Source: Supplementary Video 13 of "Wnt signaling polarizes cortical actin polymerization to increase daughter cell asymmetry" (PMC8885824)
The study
The authors film Q neuroblast divisions in living, anaesthetised C. elegans L1 larvae by spinning-disk confocal microscopy. They ask how the Q.p cell, which in wild type gives daughters of different sizes, divides, and test the roles of actin regulators and Wnt signalling.

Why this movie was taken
It tests an altered Wnt cue. The animal carries Phsp-16.2::egl-20, a heat-shock transgene that expresses the Wnt ligand EGL-20 throughout the body. The cell filmed is QL.p, the Q.p cell on the left side, during cytokinesis. Green is GFP::moesinABD, which binds F-actin. Magenta is most likely mCherry marking plasma membrane and histone (chromosomes), as in the paper's figures; the video legend does not name it. Other Q lineage cells may carry the same markers and lie close by. Single panel, one frame every 30 s, printed clock 0.0 to 9.0 min. No scale bar is visible, and the anterior-posterior direction is not labelled.

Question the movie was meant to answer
With EGL-20 expressed everywhere, where is F-actin in the dividing cell over time, and how do the sizes of its two daughters compare?

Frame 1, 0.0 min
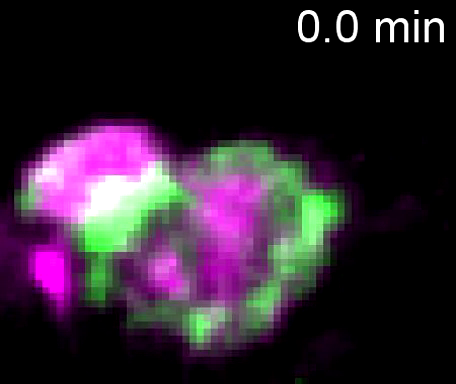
The cell is QL.p, a Q neuroblast daughter whose own division normally gives a larger anterior daughter, QL.pa, that goes on to make neurons, and a smaller posterior one, QL.pp, that dies by apoptosis. In wild type the two halves of QL.p are still nearly equal at metaphase, yet the daughters end up about threefold different in volume (PMC12322191), and myosin II is not polarised in Q.p (PMC11125515). Uneven support of the cortex by F-actin during division is therefore a good candidate. EGL-20 normally comes from the tail (PMC7252290), so its source could give QL.p a direction. Heat-shock expression throughout the body should blur that cue, and the test is whether cortical actin and daughter size still become polarised.

QL.p is probably the large rounded cell, still undivided and with no clear furrow. GFP::moesinABD outlines its cortex in an uneven shell, with the stronger patches along the side away from its compact, brightly labelled neighbour. That neighbour may be QL.aa, the small dying daughter of QL.a; in wild type QL.a's daughters lie posterior to QL.p (PMC11125515).

The probable chromosomes form a broad band across the cell with clearer cytoplasm on both sides, compatible with a metaphase plate. A separate compact spot on the neighbour side is more likely membrane. The densest F-actin lies at the neighbour's border; it could belong to either cell, so I would not yet count it as QL.p polarity.

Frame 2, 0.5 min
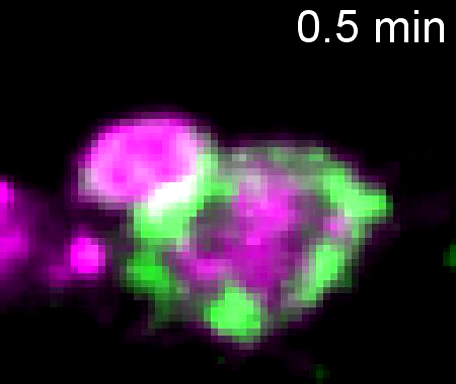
QL.p is still undivided, but its cortical F-actin has gathered from an uneven shell into fewer, stronger patches. The clearest gain is a compact patch beside one end of the chromosome band, with others on the side away from the neighbour. Actin turns over within seconds to tens of seconds in many animal cortices, so local assembly or myosin-driven gathering could do this in 30 s. A small focus change could contribute, since the whole group of cells has also shifted together, probably because the larva moved.

The probable chromosomes remain one band with darker cytoplasm on both sides. That would fit a metaphase plate seen edge-on, with the spindle pointing roughly toward and away from the neighbour. If so, the new patch lies near the future division plane, but no furrow indents there yet. The densest F-actin stayed with the neighbour's border as the cells shifted, so its owner is still unresolved.

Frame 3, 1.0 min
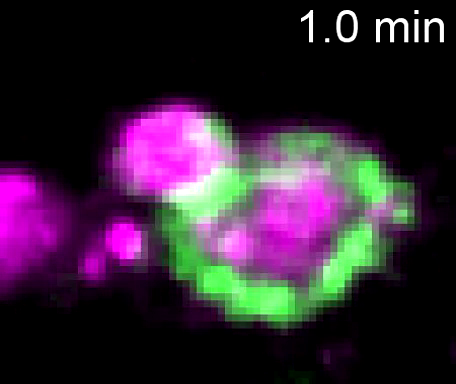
QL.p is still rearranging its cortex rather than cleaving. The separate F-actin patches have joined into a more continuous arc along the half of the cell facing away from the neighbour, while the opposite stretch of cortex stays weaker. The compact patch beside the chromosomes has spread along the edge and no membrane folds in there, so I would no longer treat it as an early sign of the division plane. Spreading within 30 s fits rapid actin turnover or cortical flow, although the cells have again moved together and the focal plane may differ slightly.

The probable chromosome mass looks rounder, as a plate would if tilted in the plane of view, so the metaphase reading is weaker in this frame but not excluded. The compact spot on the neighbour side is again separate from it. No separated chromosome sets are visible, so anaphase is not evident. F-actin remains densest against the neighbour, still without a clear owner, so neither pole can yet be called actin-rich.

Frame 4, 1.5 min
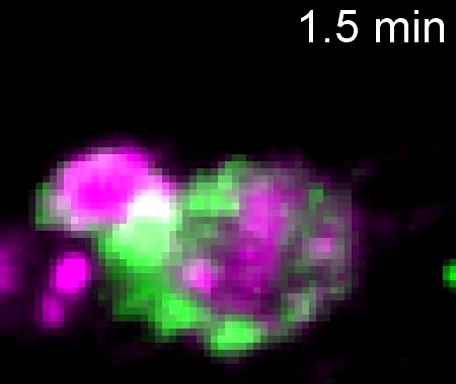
QL.p's F-actin has shifted toward its neighbour-facing half, and the cell is still undivided. The arc on the far side, continuous 30 s ago, has thinned to weak, broken signal, while strong actin remains in patches on the near side and at one flank. Local disassembly or cortical flow could do this at such speed. The cells have moved together again, however, so a tilt or focus change could also dim the far cortex; the earlier arc was at best transient, not an established polarity.

The dense F-actin at the border now fills a broader wedge reaching toward QL.p. The neighbour also shows a little F-actin on its opposite edge, so it probably carries the reporter and may own part of this wedge.

The probable chromosomes again form a band across the cell, which supports a metaphase plate whose view changes as the cells move. The compact spot lies apart from it on the neighbour side, with a fainter one near the far cortex. They might be membrane gathered at the two spindle poles. I see neither separated chromosome sets nor a convincing furrow.

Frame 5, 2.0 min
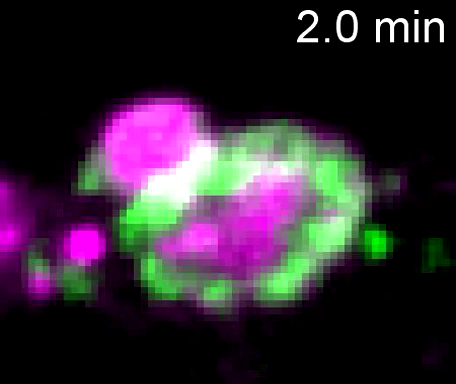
QL.p has rebuilt, or brought back into view, F-actin around almost its whole cortex, and it remains undivided. The far arc that had thinned to broken signal is again a thick, patchy band, about as strong as the patches on the near side and flanks. Renewed assembly could do this within 30 s, but the cells have shifted again and the probable chromosomes and neighbour also look different, so a change of focal plane is at least as likely. Either way, the near-sided bias I noted at 1.5 min did not last.

The broad F-actin wedge now lies as a narrower band flush along the contact with the neighbour, which fits two apposed cortices better than a protrusion from either cell.

The probable chromosomes form one oblique band, with the compact spot now almost touching its neighbour-facing side. Together they look like an elongated mass with two bright ends, but the spot was already separate at 0.0 and 1.5 min, so this is not evidence of chromosome separation. No furrow indents the cortex.

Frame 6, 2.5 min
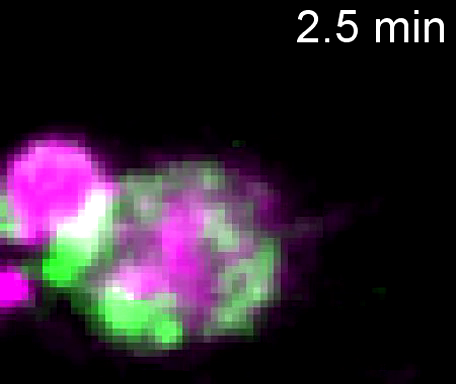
QL.p is still undivided, and its F-actin is now uneven around the cortex. A strong patch remains on the flank beside one end of the chromosome band, while the far side has become a fainter, mottled mesh. Local assembly in the patch with loss elsewhere could produce this. However, F-actin also appears inside the outline, which suggests that the focal plane now grazes the curved cortex after another shift of the cells. I would not call this polarity unless it persists.

The dense F-actin band moved with the neighbour and still hugs its edge. At its lower end, a dim gap now separates it from QL.p's bright patch, so most of the band probably belongs to the neighbour, weakening my idea of two equally contributing cortices.

The probable chromosomes still form one band across the cell. Its neighbour-facing side now merges with the compact bright spot near the flank patch, which makes the whole look bent; the spot is probably membrane rather than a chromosome arm. Cortical F-actin is interrupted between the patch and the far arc, but without an inward fold this is not a furrow.

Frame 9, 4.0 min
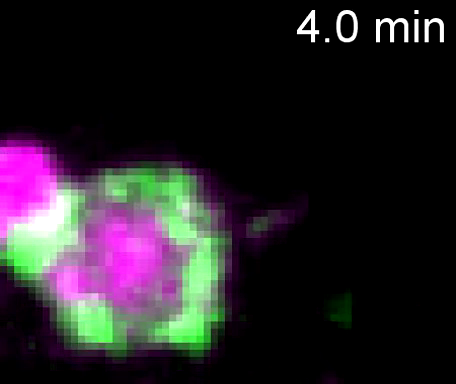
QL.p has built a stronger F-actin cortex around a compact interior, but it is still undivided 1.5 min later. The far side recovered in steps: a strong patch formed on its lower part by 3.0 min, and the signal then spread along the edge into a thick, nearly continuous band. Because this gain lasted across successive frames, cortical assembly or actin flow is more likely than a focus change alone, although the cells kept shifting. QL.p also looks slightly narrower and rounder, as expected if a tense mitotic cortex is resisting spread.

The probable chromosomes have drawn into one central mass, with no separated sets. The bright spot beside the flank patch can again be told apart from that mass and sits at the neighbour-facing edge, which supports a membrane structure.

The cortex between that patch and the far band remains actin-poor, without clear infolding. F-actin now lies strongly on several sides, so no lasting polarity is established.

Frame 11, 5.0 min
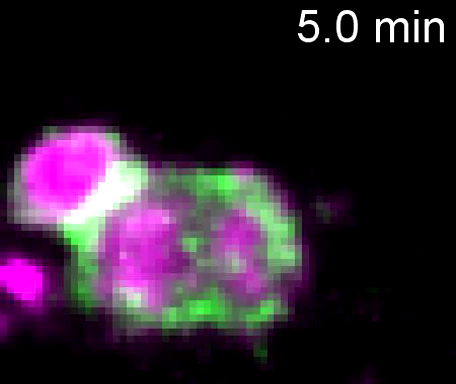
QL.p has probably entered anaphase. The single chromosome mass of 4.0 min became broad and broken by 4.5 min, and now two masses lie on either side of a chromosome-poor middle. The cell has also lengthened along the same axis and narrowed across it, as expected if the spindle is elongating while the poles give way. That axis points toward and away from the neighbour, as the plate-like band at 0.5 and 1.5 min predicted.

F-actin now lies on both flanks near the middle, with small patches between the masses. Actin gathering for a contractile ring could explain this, but no deep furrow is visible. F-actin also still lines the far end, so the cortex has not cleared to the equator alone.

The neighbour-side half looks larger and holds the broader mass, but blurred membrane signal may add to it; daughter size cannot be judged before cleavage. A thin F-actin rim around the neighbour strengthens the case that it carries the reporter, so the dense border band still cannot be credited to QL.p.

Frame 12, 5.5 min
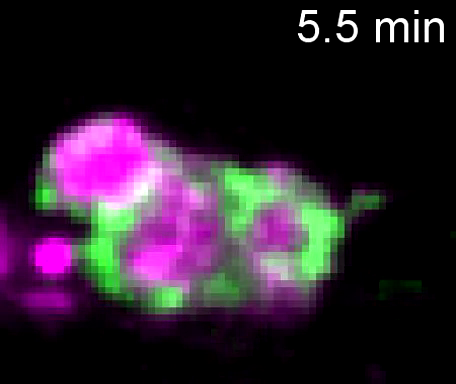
QL.p has probably moved further into anaphase and may be starting cytokinesis. The far chromosome mass is now compact, and F-actin reaches from one flank into the space between it and the broader neighbour-side mass. Actin drawn in with a one-sided furrow would look like this, but so would a cortex cut obliquely. The opposite flank has lost its strong mid-cell patch and the outline is barely indented, so a closing ring is not established.

F-actin has strengthened at both poles within 30 s. A thick cap lines the far end, while the neighbour-side edge has brightened beyond its contact with the neighbour, where the signal probably belongs to QL.p itself. Strong actin at both ends argues against enrichment at only one pole, though the dense contact band remains ambiguous.

The prospective far daughter looks smaller, but without a complete boundary, and with the cells having shifted again, that is only provisional.

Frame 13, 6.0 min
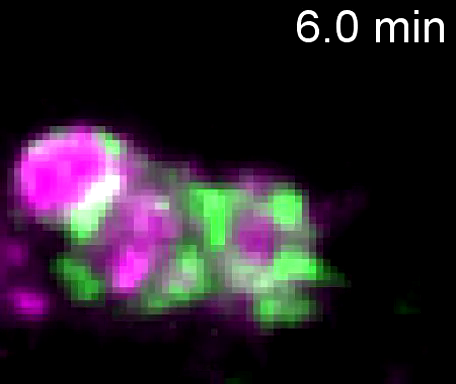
QL.p is now probably in cytokinesis. F-actin forms a dense bar reaching inward from one flank between the two chromosome masses, and a second patch has strengthened on the opposite flank, where the outline is slightly indented. Actin on both sides of the midzone fits a contractile ring cut in section better than the oblique cortex I considered at 5.5 min. A gap remains between the two, so the furrow appears incomplete.

The neighbour-side chromosomes form an elongated mass lying across the division axis, while the far set stays compact, as expected of separated sets.

Polar F-actin has changed too. The far cap has broken into separate strong patches, and the neighbour-side edge has dimmed to an isolated patch. Actin may be leaving that pole, but one frame with renewed cell movement cannot establish this. The dense contact band stayed with the neighbour, further supporting its ownership.

The far prospective daughter still looks smaller, though its patchy outer edge makes its size uncertain.

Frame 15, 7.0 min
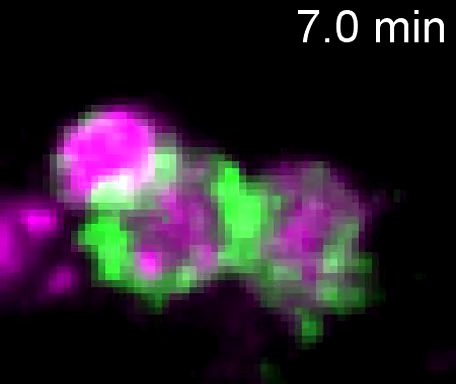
QL.p is well into cytokinesis. The separate F-actin patches of 6.0 min first broadened and met across the midzone, and now form one dense band between the two halves. The outline indents on both flanks, most deeply where it was barely notched a minute ago. This fits a contractile ring drawing the membrane inward, probably with myosin II, though blur leaves open whether a cytoplasmic bridge remains.

F-actin at the neighbour-side pole recovered to an arc by 6.5 min and is now a thick patch, so my suggestion that actin was leaving that pole was wrong. The far cap meanwhile thinned to a rim and then to weaker patches on one side. Polar actin may therefore be shifting toward the neighbour-side daughter, although renewed cell movement could dim the far cortex.

The far chromosome mass is broader and fainter, perhaps from decondensation or a focus change. With its membrane now better outlined, the far daughter looks close to the other in size, weakening my earlier impression that it was smaller.

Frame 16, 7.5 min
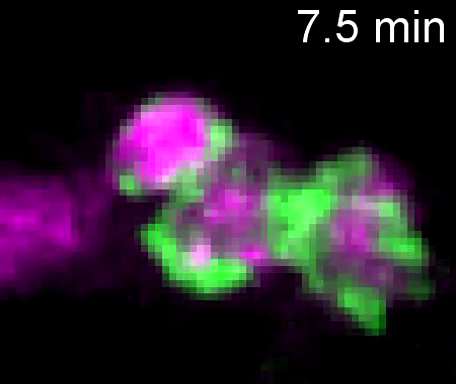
QL.p is still in cytokinesis, and both future daughters now carry strong polar F-actin. On the neighbour-side half, the thick pole patch has spread into a crescent around the outer edge, while the far half has regained strong patches along its end and lower side. Actin is therefore not simply shifting to the neighbour-side daughter, as I suggested at 7.0 min; cortical reassembly could explain the far recovery, but so could a focus change as the cells moved again.

Midzone F-actin has widened from a narrow band into a broader block that reaches into the far half. A tilted contractile ring, or actin lining two newly apposed cortices, would look like this. The waist is only slightly narrower, so closure is not shown.

The contact band has dimmed and broken up as a gap opened along part of the neighbour's border, so actin there was less stable than it seemed. The two halves still look similar in size, which fits a more equal division, though their edges are blurred.

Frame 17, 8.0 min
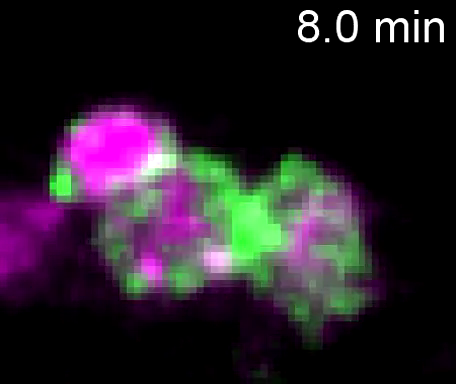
QL.p is still in cytokinesis, and its strongest F-actin is now concentrated at the midzone. The broad block of 7.5 min has become a compact, intense mass at the waist, and both flanks are notched, more sharply on the one nearest the neighbour. A tightening contractile ring would look like this, but the waist has not measurably narrowed since 7.5 min and is still about 60% of the far daughter's width, so a less tilted view of the ring explains the compaction at least as well. The ring has not visibly closed.

Both daughters have lost most of their strong polar F-actin. The neighbour-side crescent has broken into faint spots, with actin now running along that daughter's flank into the furrow, while the far daughter has a mottled rim. Disassembly or flow toward the furrow could explain this, but the cells moved again and focus may have changed. The two outer rims are now about equally bright, and neither pole has held a lasting actin excess.

F-actin is bright again at part of the neighbour's border, so its loss there was transient. The daughters remain broadly similar in size; the neighbour-side one may be slightly larger, but blurred edges leave this unsettled.

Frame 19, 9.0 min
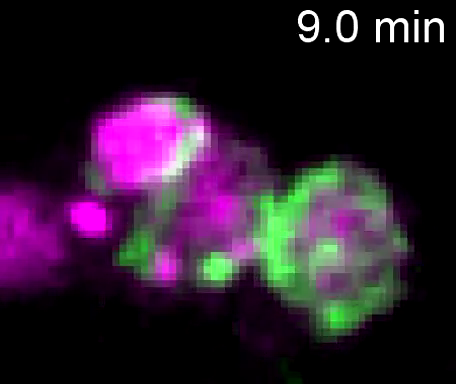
QL.p is late in cytokinesis, but its closure is not shown. The midzone F-actin stayed a compact mass at 8.5 min, while the flank away from the neighbour became clearly notched, and it has now thinned into a curved band along the far daughter's inner edge. Both flanks are pinched, yet the waist is still about half the far daughter's width, little narrower than at 8.0 min. A ring constricting slowly, then spreading into the new cortex, would produce this. Two separate daughters overlapping in a blurred view could look the same.

The far daughter has rounded up within a nearly continuous F-actin shell. The neighbour-side daughter's cortex has faded to weak signal and a few patches, over a broad mass of probable chromatin. Its outer rim is about two thirds as bright as the far one on average. The difference is clear in one frame only, and a tilt could exaggerate it, so it is not established polarity.

The daughters look roughly equal, and my hint that the neighbour-side one was larger no longer holds; their visible outlines differ by no more than about a third, with part of the neighbour-side daughter hidden. That fits loss of size asymmetry when EGL-20 is everywhere, although blurred edges limit the conclusion.

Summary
QL.p divides by separating its chromosomes and then constricting an actomyosin ring; ring position, with cortical tension and support at each pole, sets daughter size. From 0.0 to 4.0 min, QL.p was undivided, its probable chromosomes mostly a plate-like band, and its F-actin moved repeatedly around the cortex without a lasting bias, although cell movement and focus contributed to these changes. By 5.0 min, two chromosome masses flanked a clear middle and the cell had lengthened, probably in anaphase. F-actin entered the midzone from one flank at 5.5 min, lay on both sides by 6.0 min and formed a continuous band with indented flanks by 7.0 min. The waist narrowed mainly between 5.0 and 7.5 min, to about 55% of the far daughter's width, then changed little while the band broadened (7.5 min) and compacted (8.0 min). Polar F-actin meanwhile rose and fell at both ends. At 9.0 min the waist was still about half the far daughter's width. F-actin lined the far daughter's inner edge and surrounded most of it, while the other daughter's cortex was weak.

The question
This movie answers the question largely, for one animal. F-actin lay around the undivided cortex (0.0 to 4.0 min), then at both poles and the midzone (5.0 to 7.5 min), and chiefly at the midzone at 8.0 min. Neither pole kept an excess during constriction; the far daughter was richer only at 9.0 min. The daughters looked roughly equal from 7.0 min: their visible areas mostly agreed within about a third. The study's wild-type QL.p movie (Video 5) differs clearly. There F-actin forms a cap on the side away from a similar neighbour before anaphase and stays about fourfold or more brighter around the large daughter than at the small one's outer edge, and the daughters' outlines differ roughly threefold in area. So the pattern here fits loss of both actin polarity and size asymmetry when EGL-20 is everywhere. However, the neighbour-side daughter is partly hidden, outlines are not volumes, closure is unproven, and one animal without a heat-shocked control cannot establish that EGL-20 caused the change.

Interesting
First, division looked slow. At least 4 min after chromosome separation the waist was still broad, whereas wild-type QL.p had a thin neck about 1 min after anaphase in Video 5 and was nearly closed about 2.5 min after it in Video 2. A symmetric cell has a wider furrow to close, but tilt or imaging stress could also explain it. My confidence is low; timing many cells with a membrane marker in depth would tell.

Second, the neighbour kept F-actin mainly on its edge nearest QL.p, despite a partial loss at 7.5 min. Its compact, bright look matches QR.aa as labelled in Video 4, so it is probably QL.aa, a dying relative, and its side is probably posterior. A bright contact also occurs in wild-type QL.p, so it does not depend on ectopic EGL-20. It could reflect adhesion or engulfment; single-cell labelling and an apoptosis reporter could test this. If the orientation is right, the far daughter's extra F-actin at 9.0 min is on the normal, anterior side and might be a remnant of polarity.

Third, a compact spot of probable membrane signal sits on the neighbour side through most of the movie and ends with that daughter. Wild-type Q.p cells show similar spots beside the plate, at one time on both sides of it, so it is a normal feature, perhaps vesicles near a spindle pole rather than a remnant of the earlier Q division. A centrosome marker would test it.

